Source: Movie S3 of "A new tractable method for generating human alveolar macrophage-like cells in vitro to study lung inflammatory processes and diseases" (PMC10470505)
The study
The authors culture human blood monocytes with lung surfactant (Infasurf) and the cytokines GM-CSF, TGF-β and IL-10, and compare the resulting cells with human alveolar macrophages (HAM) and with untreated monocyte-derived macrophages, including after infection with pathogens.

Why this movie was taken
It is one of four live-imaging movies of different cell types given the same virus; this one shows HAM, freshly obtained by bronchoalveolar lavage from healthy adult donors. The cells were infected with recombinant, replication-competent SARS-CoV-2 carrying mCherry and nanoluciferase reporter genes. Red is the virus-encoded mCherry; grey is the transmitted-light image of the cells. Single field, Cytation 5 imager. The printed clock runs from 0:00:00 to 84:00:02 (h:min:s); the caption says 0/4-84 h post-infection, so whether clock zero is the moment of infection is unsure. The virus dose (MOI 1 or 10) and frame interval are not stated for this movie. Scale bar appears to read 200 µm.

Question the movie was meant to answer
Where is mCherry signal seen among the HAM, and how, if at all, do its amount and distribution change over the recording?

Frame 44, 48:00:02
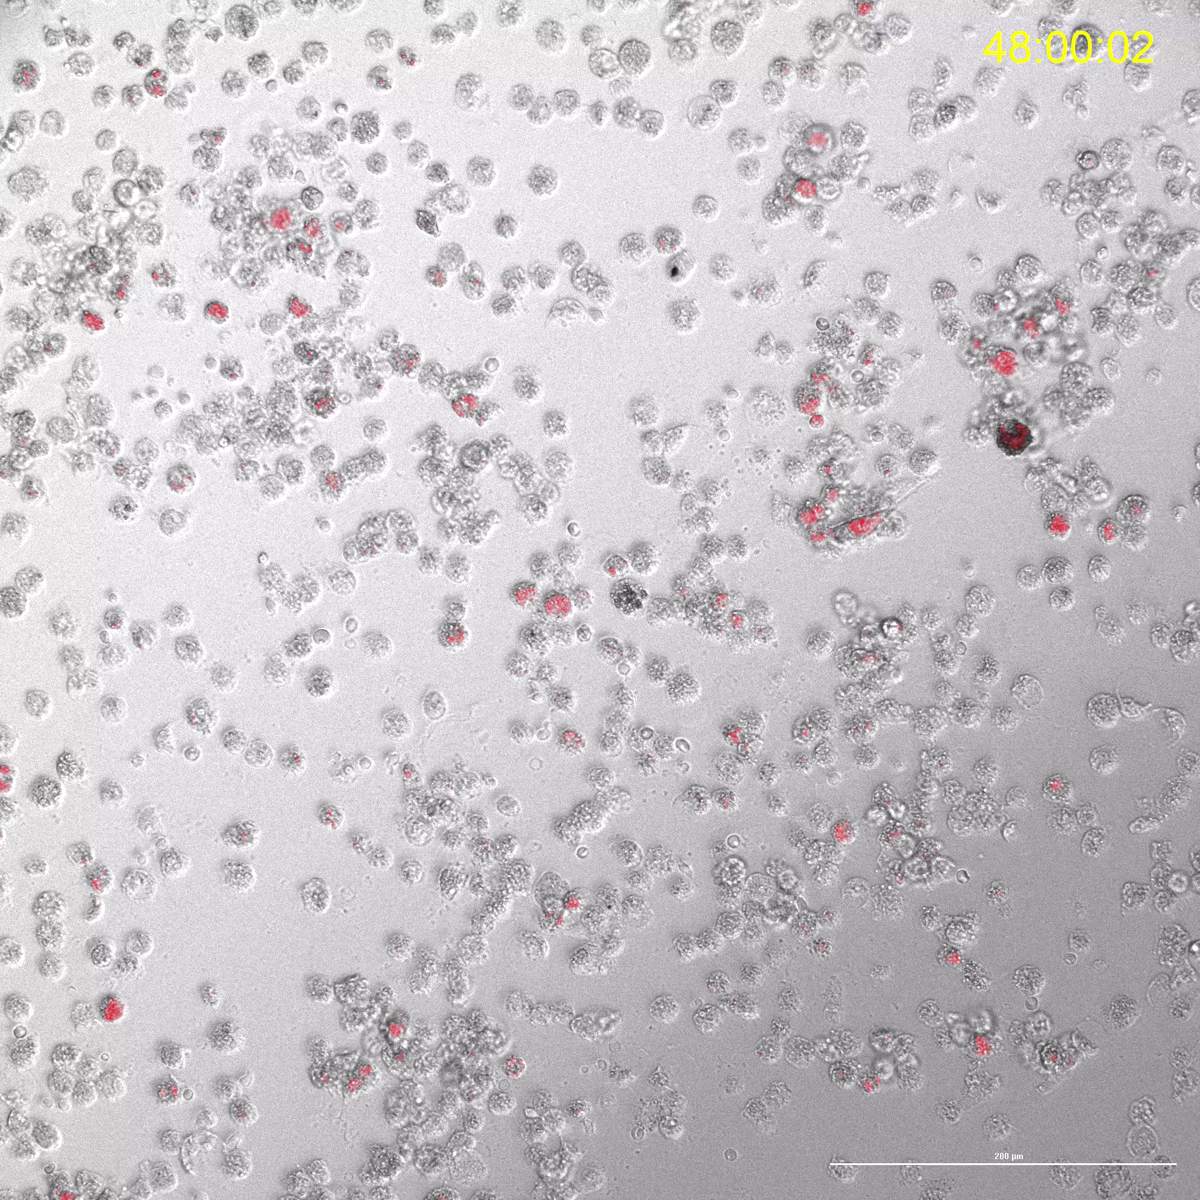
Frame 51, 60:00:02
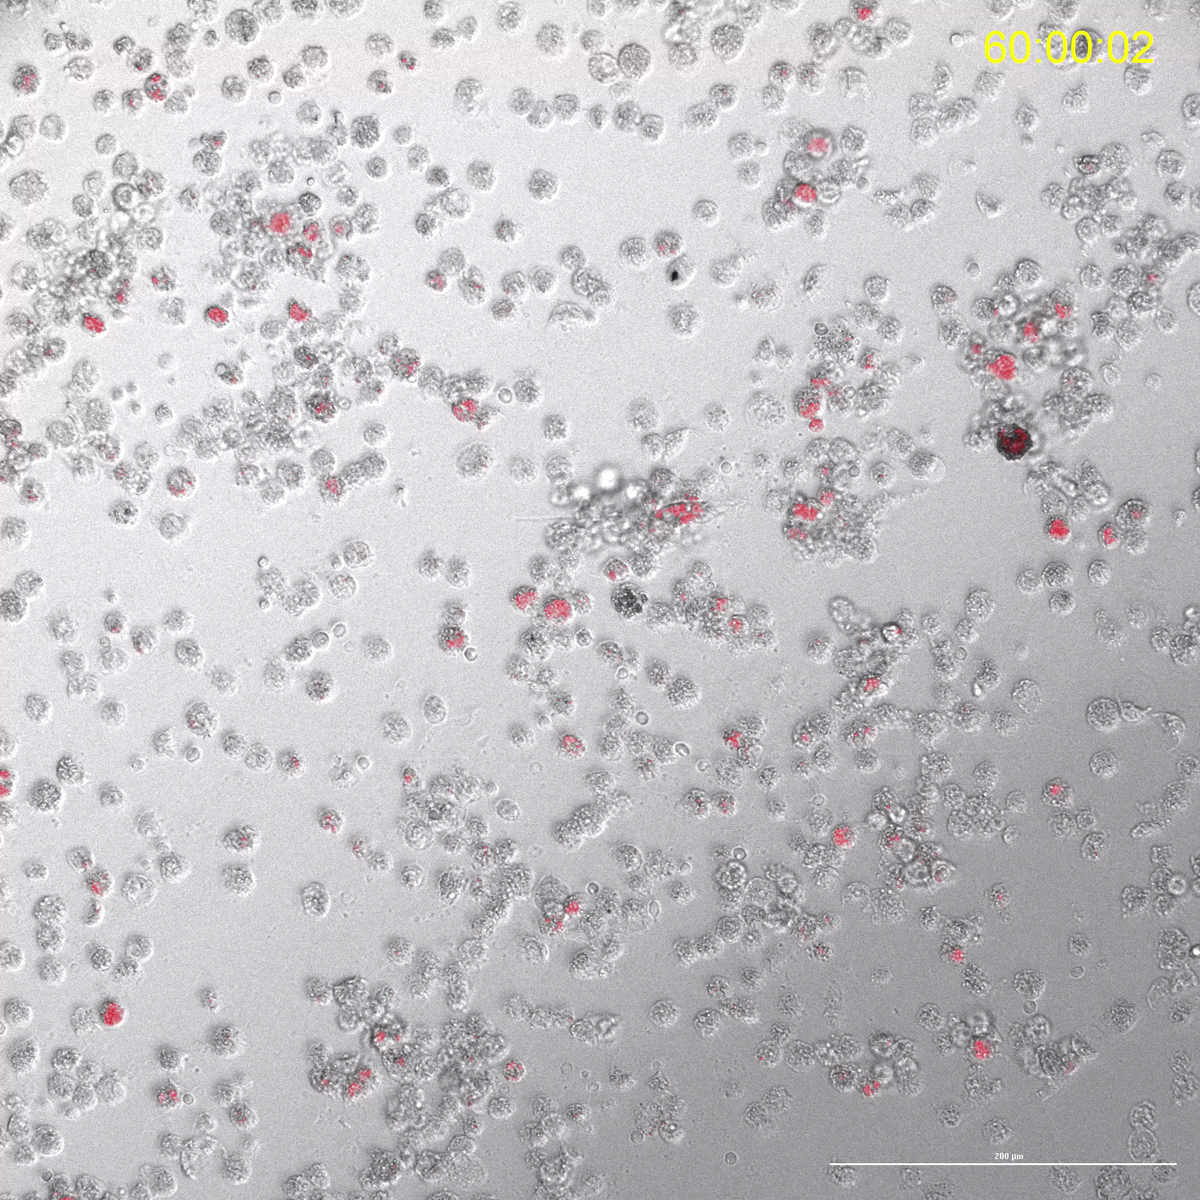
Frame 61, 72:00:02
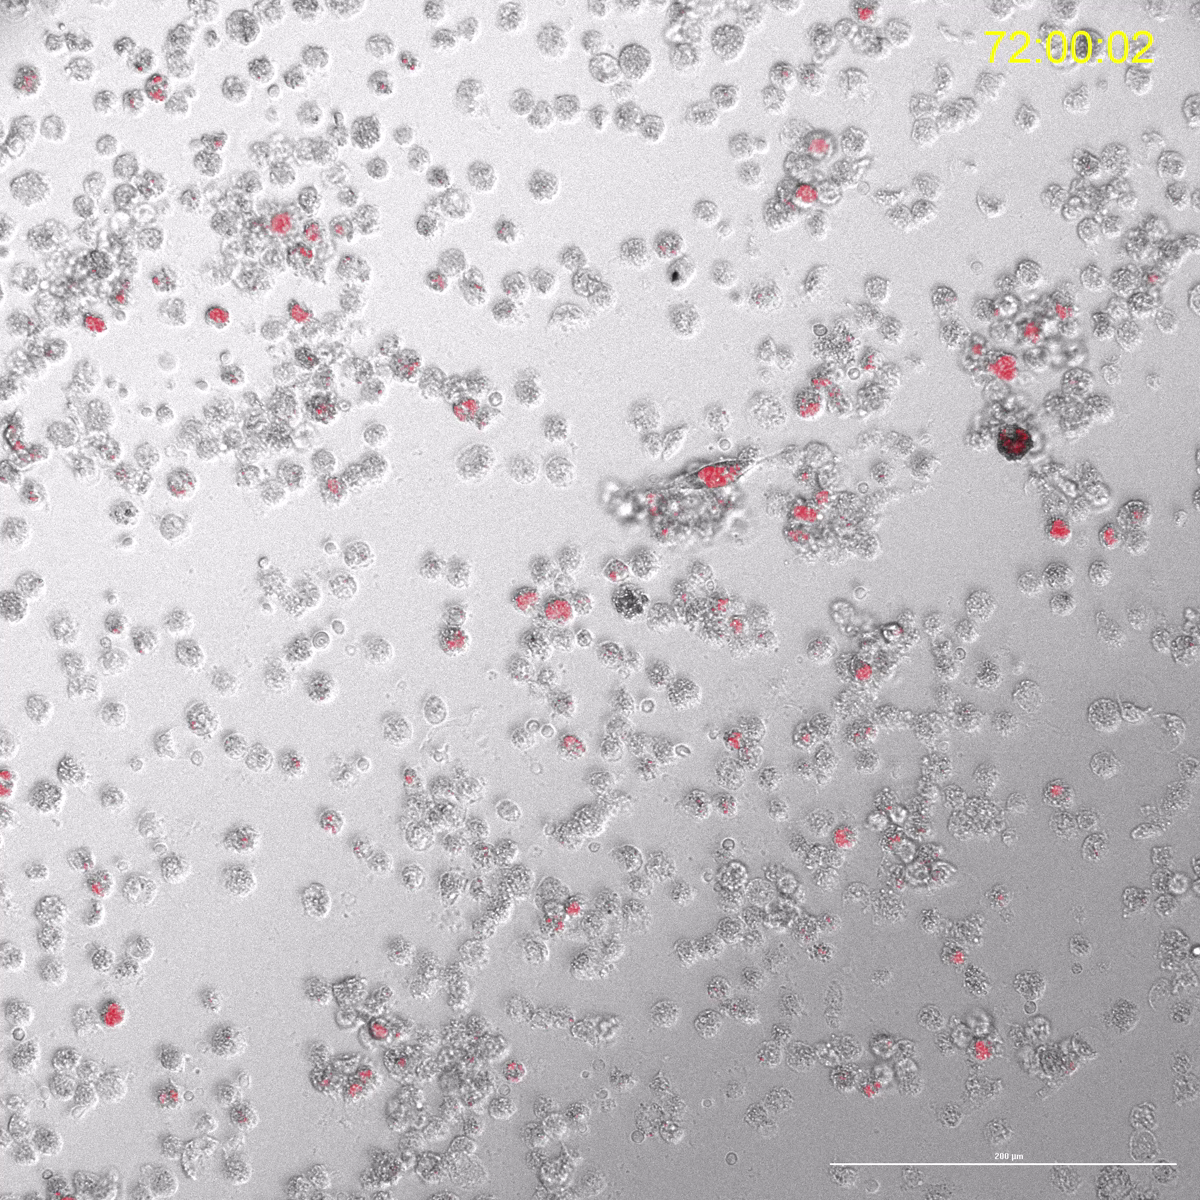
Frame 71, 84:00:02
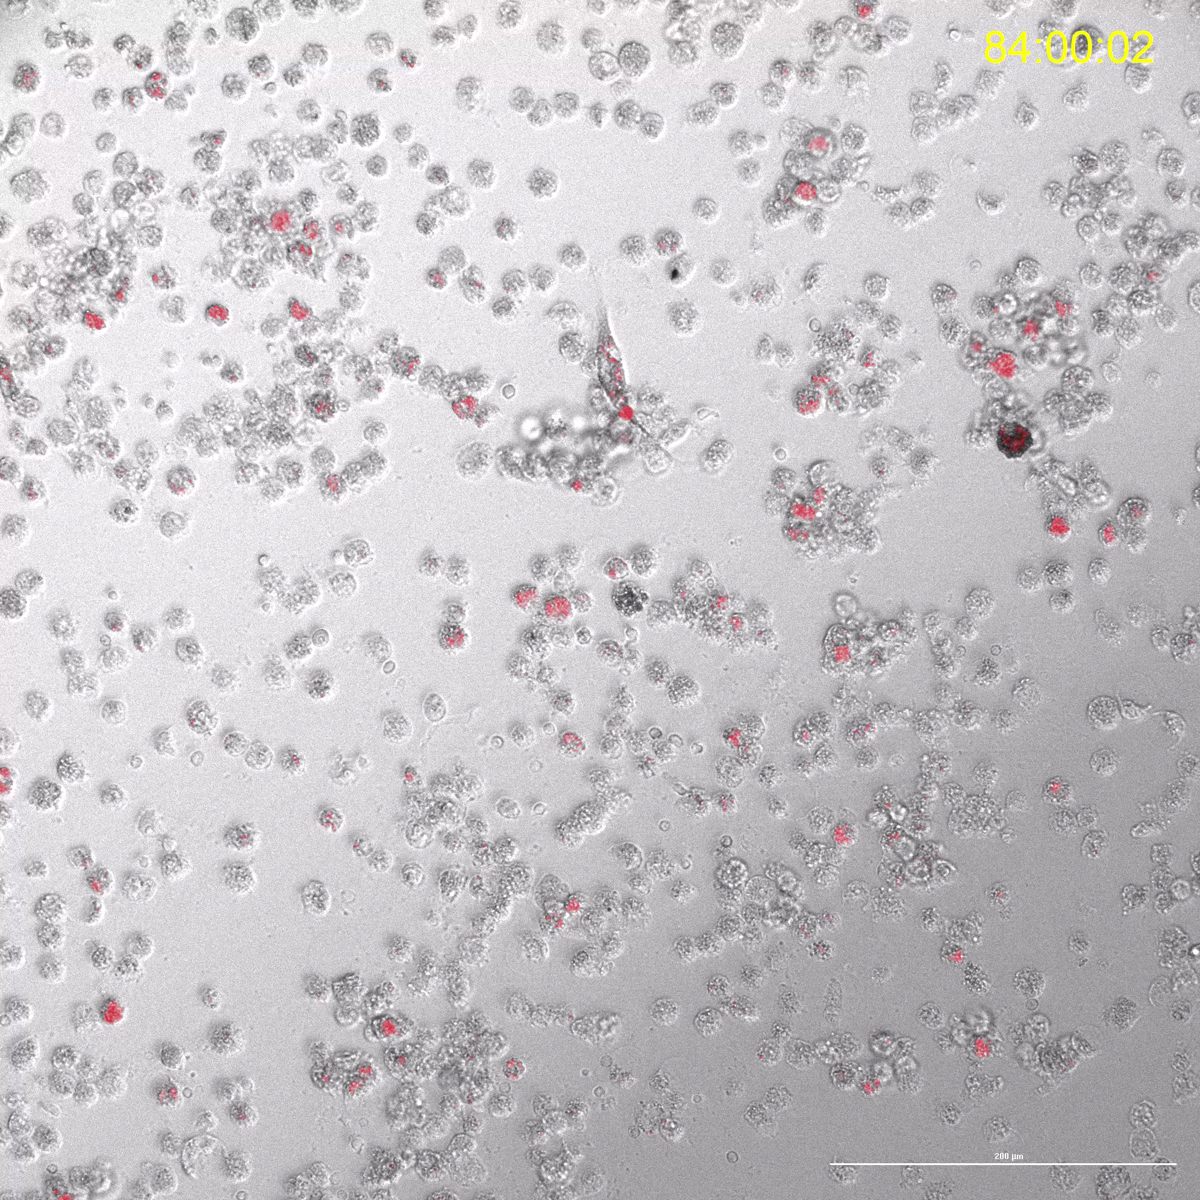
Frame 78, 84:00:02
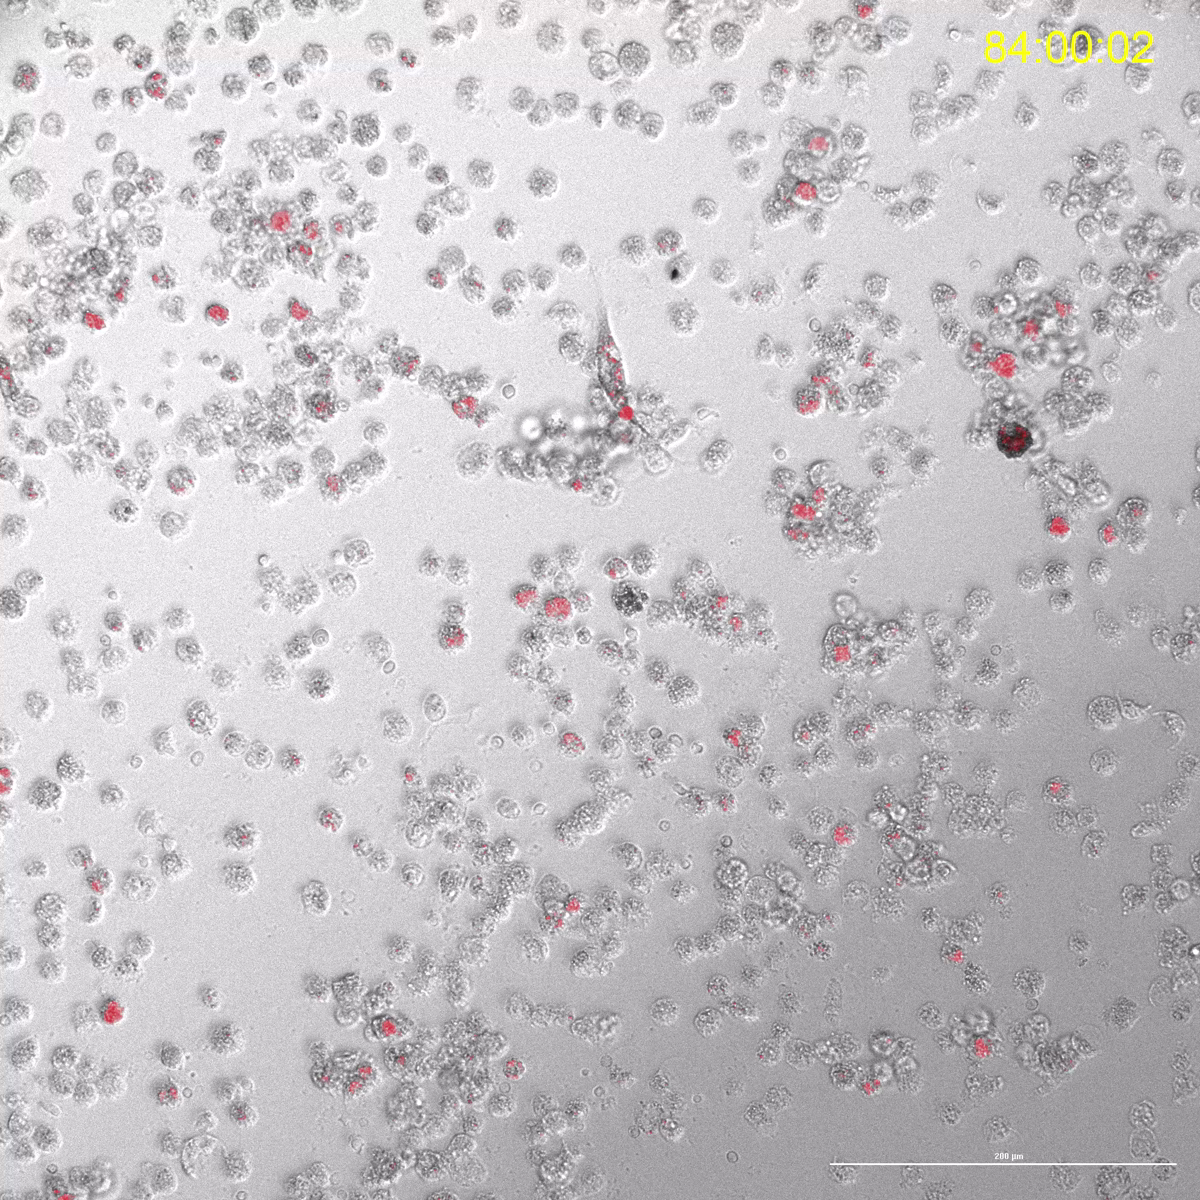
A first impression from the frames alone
One loaded spindle cell and a multicellular pile travel together and turn by about a right angle. Seen: at 60 h a spindle cell sits at the edge of a compact pile. At 72 h both have shifted toward the neighbouring clump. At 84 h the spindle cell points a new way, about 90 µm from its 72 h place, and the pile has come with it, while most nearby single cells barely moved. Known: macrophages and fibroblast-like cells can pull on attached neighbours through actomyosin. Inference: one polarized cell may tow or steer otherwise sluggish macrophages. Alternatives are that the pile crawls by itself and carries the spindle cell, or that a loosely attached raft is displaced by local fluid. With images 12 h apart, the identity of the spindle cell is inferred. The background does not predict this behaviour, and the pile is the largest moving structure in the field.

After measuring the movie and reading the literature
A spindle cell and macrophage heap move together
In one dish of almost motionless human lung macrophages, one red spindle-shaped cell and one heap of round cells shift together in two successive 12-hour steps; whether the spindle cell pulls the heap, or gathered it, cannot be seen.

What is missing comes first. With images 12 h apart nobody can see whether the spindle cell or the heap moves first, or follow single cells into the heap. There is no marker, perturbation or uninfected film. Towing is therefore untested.

What is seen is one event in one field of human alveolar macrophages. The 80-frame file contains eight images. From 48 h on, cells that could be matched shift less than 1 µm between images. Against this stillness, one spindle cell with red signal and one heap of rounded cells stay together in three of three images and move in two of two intervals: the spindle about 29 then 72 µm, the heap about 23 then 57 µm (the heap outline is approximate). The reader's joint turn is not supported. The spindle swings by about a right angle while the heap stays roughly horizontal.

The heap is not there at 48 h and is there at 60 h, with thin processes leaving it on both sides in one line. A bright, elongating cell in the right-hand clump at 36-48 h may be the same spindle about 106 µm earlier; that identity is inferred.

I asked whether cells are lost from place around the supposed path. Pattern loss is enriched in five of five intervals (for example 9 of 24 against 13 of 323 at 48-60 h; random-path p 0.001-0.030, uncorrected, site chosen after viewing). This count includes the moving heap and the spindle. The stricter count of emptied spots is much weaker: at 48-60 h only 2 of 10 lie within 75 µm of the path, and 6 lie 83-161 µm away to the left; rank tests there give 0.12-0.18. Gathering along the path is thus not established.

One motile cell dragging attached macrophages remains the likeliest single reading (about 45%). Independent aggregation with the spindle as a passenger (30%), local lifting of a loose raft (12%) and different spindles (12%) stay open. The heap's reversal of direction and its lack of rotation count against a steady tow.

The paper reports over 98% macrophages in BAL and uses the movies for virus persistence only. Fig S6D was not viewed. BAL can yield motile fibroblasts, and macrophage touch can trigger fibroblast contraction, the nearest opened result. What is left as new is a single unexplained co-displacement. It cannot be tested in the companion movies. Imaging every few minutes with macrophage and fibroblast markers would settle it.

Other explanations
(1) Macrophages aggregate or crawl together and the spindle is merely attached: about 30%. For: clumps exist from 0 h; the sites emptied at 48-60 h lie away from the spindle path. Against: 93-98% of cells far from the path stay put per interval.
(2) Loose raft moved by fluid or plate handling: about 12%. For: the heap is stacked and out of focus, so weakly held. Against: cells beside it move under 1 µm; debris was not tracked, so local lifting is not excluded.
(3) Different spindle cells at different times: about 12%. For: 12 h gaps; shape and red pattern change at 84 h (red area 216 to 149 µm2). Against: no second such cell noticed in the sheets viewed (not systematically searched); the heap keeps bright out-of-focus beads and a red member.
(4) Stage shift or splice: about 1%, excluded by registration.

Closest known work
Nearest opened: PMC11498225 (passages): touch by profibrotic mouse macrophages makes fibroblasts contract via alpha-v-beta-3/Piezo1. Same: mechanical macrophage-fibroblast contact. Differs: known cell types, readout is fibroblast and gel contraction, no carrying of macrophages. PMC9318103 (passages) and PMC1386661 (passages): motile, elongated fibroblasts grow from BAL, mostly of patients. Same: possible source of a spindle cell. Differs: no gathering of macrophages. Abstracts only: PMC6110746, PMC11360141 (leader/follower pulling in cohesive tissue); PMC7479939, PMC12491826 (macrophages pull airineme vesicles); PMC6958389 (macrophage clusters after mycobacterial infection). Left as new: one unexplained co-displacement of a spindle cell and a macrophage heap in human BAL culture.

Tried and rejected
Stage drift and splice: rejected. Bulk displacement of the field: rejected; local lifting not excluded. Joint rotation: not supported. Serial gathering along a straight path: my earlier stronger reading, narrowed because only 2 of 10 vacated sites at 48-60 h are within 75 µm of the path. mCherry load as the cause: by eye most strongly red cells stay put; not measured. Replication in AML/MDM: not separable from general motility.

